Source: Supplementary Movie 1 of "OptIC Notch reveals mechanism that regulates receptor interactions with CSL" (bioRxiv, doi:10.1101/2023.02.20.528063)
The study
The authors build a light-controlled Notch tool in Drosophila to study how the Notch intracellular domain (NICD) and the DNA-binding protein CSL interact. In OptIC-Notch, NICD tagged with mCherry is tethered to a heterologous transmembrane domain. Blue light is designed to reassemble a split TEV protease and uncover its cutting site next to the tag, so that mCherry::NICD can be cut from its tether.

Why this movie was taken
It is part of the basic test of the tool. Live third-instar larval salivary glands expressing OptIC-Notch (membrane construct plus CRY-TEVc) are dissected under red light, then exposed to 458 nm light for 10 minutes while mCherry is imaged. There is one greyscale panel; brighter means more mCherry-tagged protein, whether tethered or cut. Movies were taken by confocal microscopy in a single plane, with a stated interval of 2.58 s; the file has more frames than this implies, so use the printed clock (00:00 to 10:00, min:s). Scale bar 20 µm.

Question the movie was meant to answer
Does the distribution of mCherry signal within the cells change during blue-light exposure, and if so where and how soon?

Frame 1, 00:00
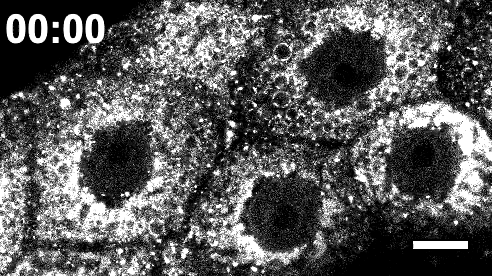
These are secretory cells of the larval salivary gland, whose giant polytene nuclei, here about 28–29 µm across, make it easy to tell nuclear from cytoplasmic protein. In normal Notch signalling, ligand binding leads to proteolytic release of NICD, which enters the nucleus and joins CSL on DNA to activate target genes. OptIC-Notch replaces the ligand with blue light: the reassembled TEV protease should cut mCherry::NICD from its membrane tether, and NICD's own nuclear localisation signals should then carry it through the nuclear pores. The experiment asks whether and how soon mCherry moves, though mCherry itself cannot distinguish cut from tethered protein.

At the start, most of the pool is held outside the nucleus. Four nuclei stand out as dark, with still darker nucleoli, while mCherry fills the surrounding cytoplasm, is densest around several nuclei, and outlines many small round compartments. That fits a membrane-anchored protein, probably in the ER and on or around secretory granules; without organelle markers I can't say which. Cell borders are mostly dark, so little of the pool appears to sit at the plasma membrane in this plane. The nucleoplasm is faint but already brighter than the nucleoli in all four cells, so it probably holds a slight leak or stray cytoplasmic light rather than detector noise alone. This dim level is the baseline for any import.

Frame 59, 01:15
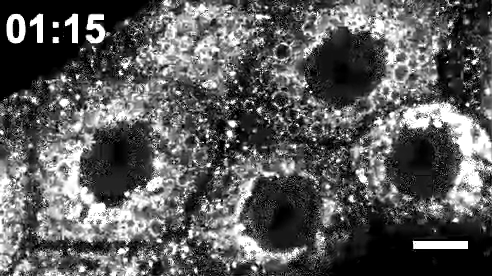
Within the first 75 s of blue light, these cells appear to begin moving mCherry::NICD into the nucleus, although nearly all of it is still outside. The clearest gain is in the nucleus farthest from the cell with the densest perinuclear pool: its nucleoplasm starts to climb at about 40 s and is now roughly 16% above its starting brightness. The other three are only about 5–8% up, still close to what video compression could hide or produce. All four nuclei remain dark beside a bright perinuclear cytoplasm, and the rims of the round compartments persist, so most of the pool has probably not left its membranes.

A lag of this order is expected. In other systems, cryptochromes bind their partners within seconds of blue light, but here the split TEV must then reassemble and cut, and TEV is a slow protease. Freed NICD must also pass the nuclear pores and fill a very large nucleus before it shows. The early gain fits the first of that freed protein arriving, but mCherry alone can't show that cutting has happened.

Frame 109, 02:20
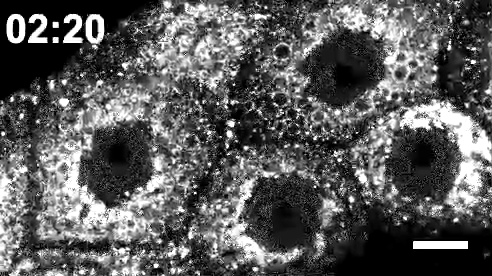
After 2 min 20 s of light, all four nuclei are gaining mCherry::NICD in the nucleoplasm, although most of the protein is still outside. Their nucleoplasm has brightened through this interval and is now about 16–30% above the start, with the earliest nucleus still ahead, while the nucleoli stay black and stand out more clearly. That is the pattern expected if freed NICD is entering the nucleoplasm, where CSL and chromatin are, and staying low in the nucleolus. Compression makes the texture break into smooth patches and reform, but the average brightness climbs through those changes. Empty regions beside the gland don't brighten, so this is not a general shift in display level.

The perinuclear pools remain dense and the round compartments keep their rims, so there is no visible draining of the tethered store. That doesn't exclude cutting, because a small released fraction would hardly dent so bright a pool.

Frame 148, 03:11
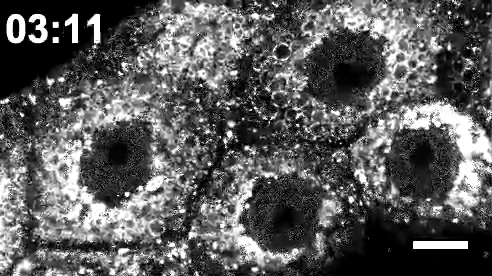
The nuclear pool of mCherry::NICD keeps growing: after 3 min 11 s of light, the nucleoplasm of the four nuclei is about 26–47% brighter than at the start, and clearly above its level at 02:20. The speckle broke into smooth patches around 02:37 and then returned, but that is compression; the average brightness rose steadily through it. The nucleoli remain dark, so the gain is in the nucleoplasm rather than a haze over the whole nucleus.

The dense perinuclear pools persist without measurable loss, and many compartments keep their rims while shifting slightly, as expected of living cytoplasm. If NICD faces the cytosol, as the design requires, even molecules on internal membranes should be within the protease's reach. Arrival is now faster than in the first minute, which would fit protease being assembled and the first cut molecules building up before a steady supply is reached. TEV cutting is probably the slow step, although slow nuclear import remains possible.

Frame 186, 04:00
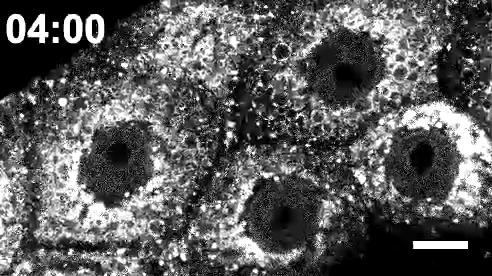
All four nuclei keep adding mCherry::NICD to the nucleoplasm, which by 04:00 is about 40–60% brighter than at the start. The climb over this interval is as fast as over the last, so entry looks continuous. In the cell with the densest perinuclear pool, the nucleolus has stayed sharply black against a dim grey nucleoplasm since about 03:18. The other nuclei show the same rise, though one nucleolar edge blurs and sharpens again as compression patches come and go. A small imported pool, mixing among the chromatin but largely kept out of the nucleolus, would explain this.

The densest perinuclear pool does not give the brightest nucleus: the nucleus farthest from it, in a cell with bright cytoplasm spread more widely, is still slightly ahead. The relevant store is therefore probably the whole cytoplasmic pool rather than its brightest patch, though that is a guess from a few cells. The perinuclear pools and many compartment rims persist, so after four minutes most of the protein is still outside the nucleus, and probably still tethered.

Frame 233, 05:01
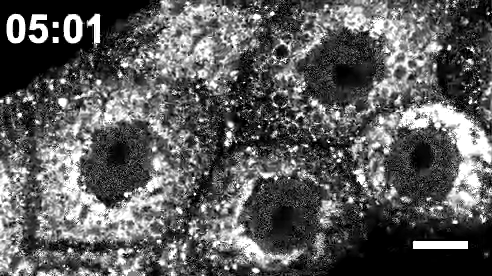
The nucleoplasm is now clearly gaining mCherry::NICD in all four cells: on average it is about two-thirds brighter at 05:01 than at the start, after another minute of steady rise. A dim grey signal covers most of each nucleoplasm, while the nucleoli stay darker, although compression blurs some of their edges. Slow release of NICD, followed by import and spreading through the nucleoplasm, would explain this. The gain is as large deep in each nucleus as near its edge, and nuclear outlines hardly shift, so light spilling in from the cytoplasm is an unlikely source.

The signal shows no bright band or spot. In other salivary gland work, active Notch gives CSL a prominent chromosomal band at the E(spl) locus (PMC5855320), but so faint an NICD pool could hide one, and the locus may not lie in this plane.

The dense perinuclear pools and many compartment rims persist, so any released fraction is still small compared with the store outside the nucleus.

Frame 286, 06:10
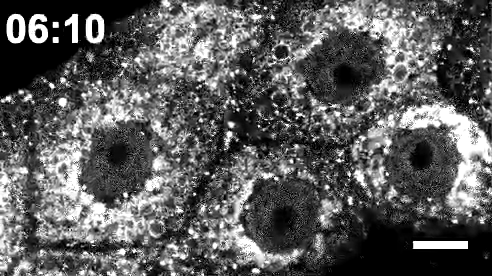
The nucleoplasm now holds a growing pool of mCherry::NICD that is almost twice as bright, on average, as its starting level. It has risen through this interval in all four nuclei at about the same pace as over the preceding minutes, and the nucleoli stand out as rounder, mostly sharper dark bodies. Where compression smooths the nucleoplasm, the patches look grey rather than black. Out-of-focus cytoplasmic light should haze the nucleolus too, so its darkness favours protein in the nucleoplasm.

The signal shows no gradient inward from the nuclear edge. Molecules that have entered are therefore probably mixing faster than new ones arrive, which would make supply, by cutting or pore transport, the limiting step. No chromosomal band or spot is visible, so binding to CSL at target genes can't be judged.

The perinuclear pools and compartment rims persist. The cytoplasm around the nuclei has dimmed by at most a few percent, which could be protein leaving or mCherry bleaching, so most of the protein remains outside the nucleus.

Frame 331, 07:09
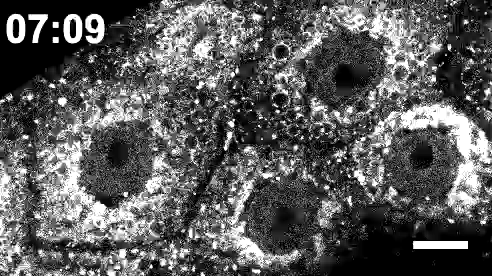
The nucleoplasm is still adding mCherry::NICD at a steady pace: its brightness rose by about another 9% over this minute, in all four nuclei, and is now roughly double the starting level on average. The rise survives at 07:09, when the compression texture abruptly sharpens, so it is not an encoding effect. The nucleoli stay darker, although the one beside the crescent-shaped perinuclear pool blurs at times. Nuclear outlines and nucleolar positions barely change, which argues against focus drift bringing in cytoplasmic light.

A pool that keeps rising at an unchanging rate means import exceeds loss by export, degradation or bleaching, and that the supply is not yet running down. New synthesis is an unlikely source within minutes, because mCherry must also mature before it fluoresces, so release from the existing tethered store fits better. The perinuclear pools and compartment rims show at most a few percent of loss, so that store remains large. The nucleoplasm still shows no bright chromosomal band.

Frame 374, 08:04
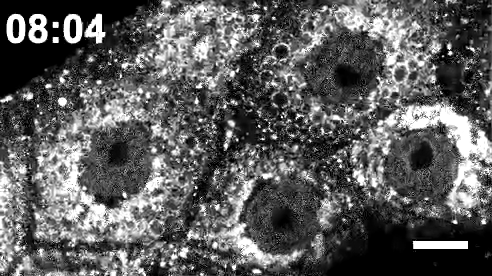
The nucleoplasm goes on gaining mCherry::NICD at the same rate, another 8% or so since 07:09, with no sign of a plateau. All four nuclei show the same contrast with their nucleoli, including the one beside the crescent-shaped perinuclear pool, whose blurred nucleolus has been distinct since about 07:37. The nuclei differ, however. The one beside the densest perinuclear pool and the one farthest from it are equally bright, while the other two, in cells with less cytoplasmic mCherry around the nucleus, are dimmer. That fits release scaling with available substrate, though four cells are few and expression of the protease could differ too.

Dim does not have to mean few molecules: a polytene nucleus this wide has a huge volume, so many imported molecules would be diluted into a faint grey. The nucleoplasm is also slightly mottled, in patches that keep their places for minutes, so the protein probably partitions unequally between chromosomes and the space around them; without a DNA marker I can't say which holds more. No discrete bright band has appeared.

The perinuclear pools and compartment rims persist. The brightest pools look saturated, so a modest loss there would be hidden.

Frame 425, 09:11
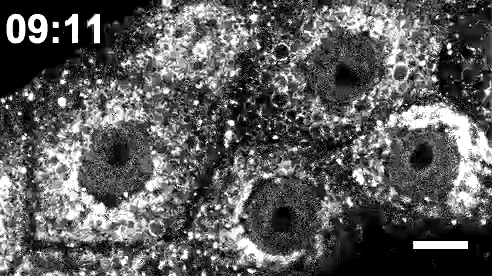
The nucleoplasm is still gaining mCherry::NICD, about another 8% since 08:04, so the average signal is now roughly 2.4 times the starting level. Entry has kept almost the same pace, without a plateau. The nucleoli remain much darker than the nucleoplasm. The one in the nucleus farthest from the densest pool has slowly become less black over the last few minutes, but it stays far below the nucleoplasm around it; that could be nucleoplasm lying above and below it, or slight entry.

The continued accumulation bears on how the protein arrives. Unassisted passage through nuclear pores becomes slow above roughly 40–60 kDa (PMC9437005), and mCherry fused to NICD should exceed that, so if this is freed NICD, it most likely arrives by active import using its own localisation signals. Chromatin or CSL binding might help retain it, but no discrete band shows that.

The perinuclear pools and many compartment rims persist, so most protein remains outside the nucleus after nine minutes. Some of that could already be cut and awaiting import, since cytosolic NICD would be hard to see against such bright membranes.

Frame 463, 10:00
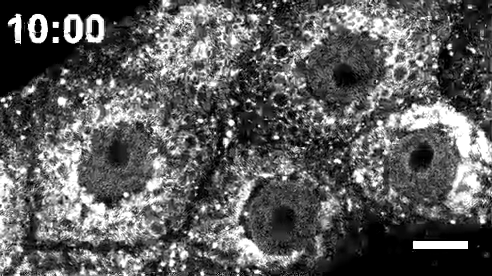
After ten minutes of blue light, the nucleoplasm is still accumulating mCherry::NICD, while most of the visible protein stays outside the nucleus. The rise continued over this last interval in all four nuclei. Three now stand at about 2.7–2.8 times their starting brightness and the one beside the crescent-shaped pool at about 2.1 times. The nucleoli remain dark by comparison. The nucleolus farthest from the densest pool has greyed a little further, which may be slight entry or nucleoplasm above and below it; the partial greying beside the crescent-shaped pool comes and goes, so it probably isn't entry.

Across the movie, the nuclear signal leaves its baseline within about 0.7–1.6 min, depending on the nucleus, and then climbs almost linearly. The cytoplasm around the nuclei dims by only about 3–4%, which bleaching could also produce. A brief delay while protease assembles, then steady cutting of a large store followed by import, would explain this. Cutting may be limited by the amount of assembled TEV or by how much substrate it reaches.

The movie doesn't show that light caused the rise: that needs a gland kept dark or one lacking the protease. Nor does it show CSL binding, since no bright chromosomal band appeared.

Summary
OptIC-Notch makes NICD release depend on light: blue light should rebuild a split TEV protease, which cuts mCherry::NICD from its membrane tether so that it can enter the nucleus. At 00:00 these salivary gland cells hold the protein almost entirely outside their giant polytene nuclei, densely around several nuclei and on the rims of round compartments, with only a dim nucleoplasmic baseline. The nucleoplasm starts to brighten within about 0.7–1.6 min, depending on the nucleus, and from about 02:00 climbs almost linearly to the end with no plateau. It is on average about 1.7 times the starting brightness at 05:01, double at 07:09 and 2.5 times at 10:00, while the nucleoli stay much darker. The cytoplasm around the nuclei dims by only about 3–4%, although saturation could hide some loss and bleaching could cause some. A short delay, then steady cutting of a large store followed by active import, would explain this. Cutting, protease assembly and import were not observed separately, so the slow step remains a guess.

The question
Yes. mCherry changes distribution during illumination: it accumulates in the nucleoplasm of all four nuclei, while the nucleoli stay darker and most protein remains cytoplasmic. Measured averages put the start at about 40 s in one nucleus and 1.2–1.6 min in the other three; by eye, noise and compression hide the change until about 4–5 min. Comparing 00:00 with 05:01 and 10:00 shows it best. Empty regions beside the gland don't brighten and the gain reaches the nuclear centre, so a display shift or cytoplasmic haze doesn't explain it. Display brightness may not be proportional to protein amount. The movie has no dark or protease-free gland, so it doesn't show that light or cutting caused the rise, nor does it show CSL binding or target activation.

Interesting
First, the nuclear signal rises at a nearly constant rate once under way. That suggests a steady supply, little loss and a store far from exhausted, but it doesn't say whether cutting or import sets the rate. Longer recordings, a light-off step, and release of a pre-cut form would separate them.

Second, mCherry::NICD stays low in the nucleoli as the nucleoplasm brightens, and the nucleoplasm is mottled in patches that keep their places for minutes. NICD may be excluded from dense structures or retained by chromatin. I am fairly sure of both patterns, but not of their cause. DNA and nucleolar markers, FRAP and a CSL-binding mutant would help.

Third, many compartments, roughly 3–6 µm across, carry mCherry on their rims, while cell borders stay mostly dark. In other work, mature glue granules are 3–3.5 µm across (PMC10099382), similar to the smaller ones, so the tethered protein may sit on granule membranes or on ER between them. The rims are clear; their identity is a guess. Co-imaging granule and ER markers would test it.

Fourth, the cells with more mCherry around the nucleus gained more in the nucleus: the two brightest cells gained about 50 display units, the two dimmer ones about 40 and 33. Release may scale with substrate, but four cells with partly saturated stores are weak evidence, and protease level may differ too. Measuring both across many cells, with dark controls, would test it.

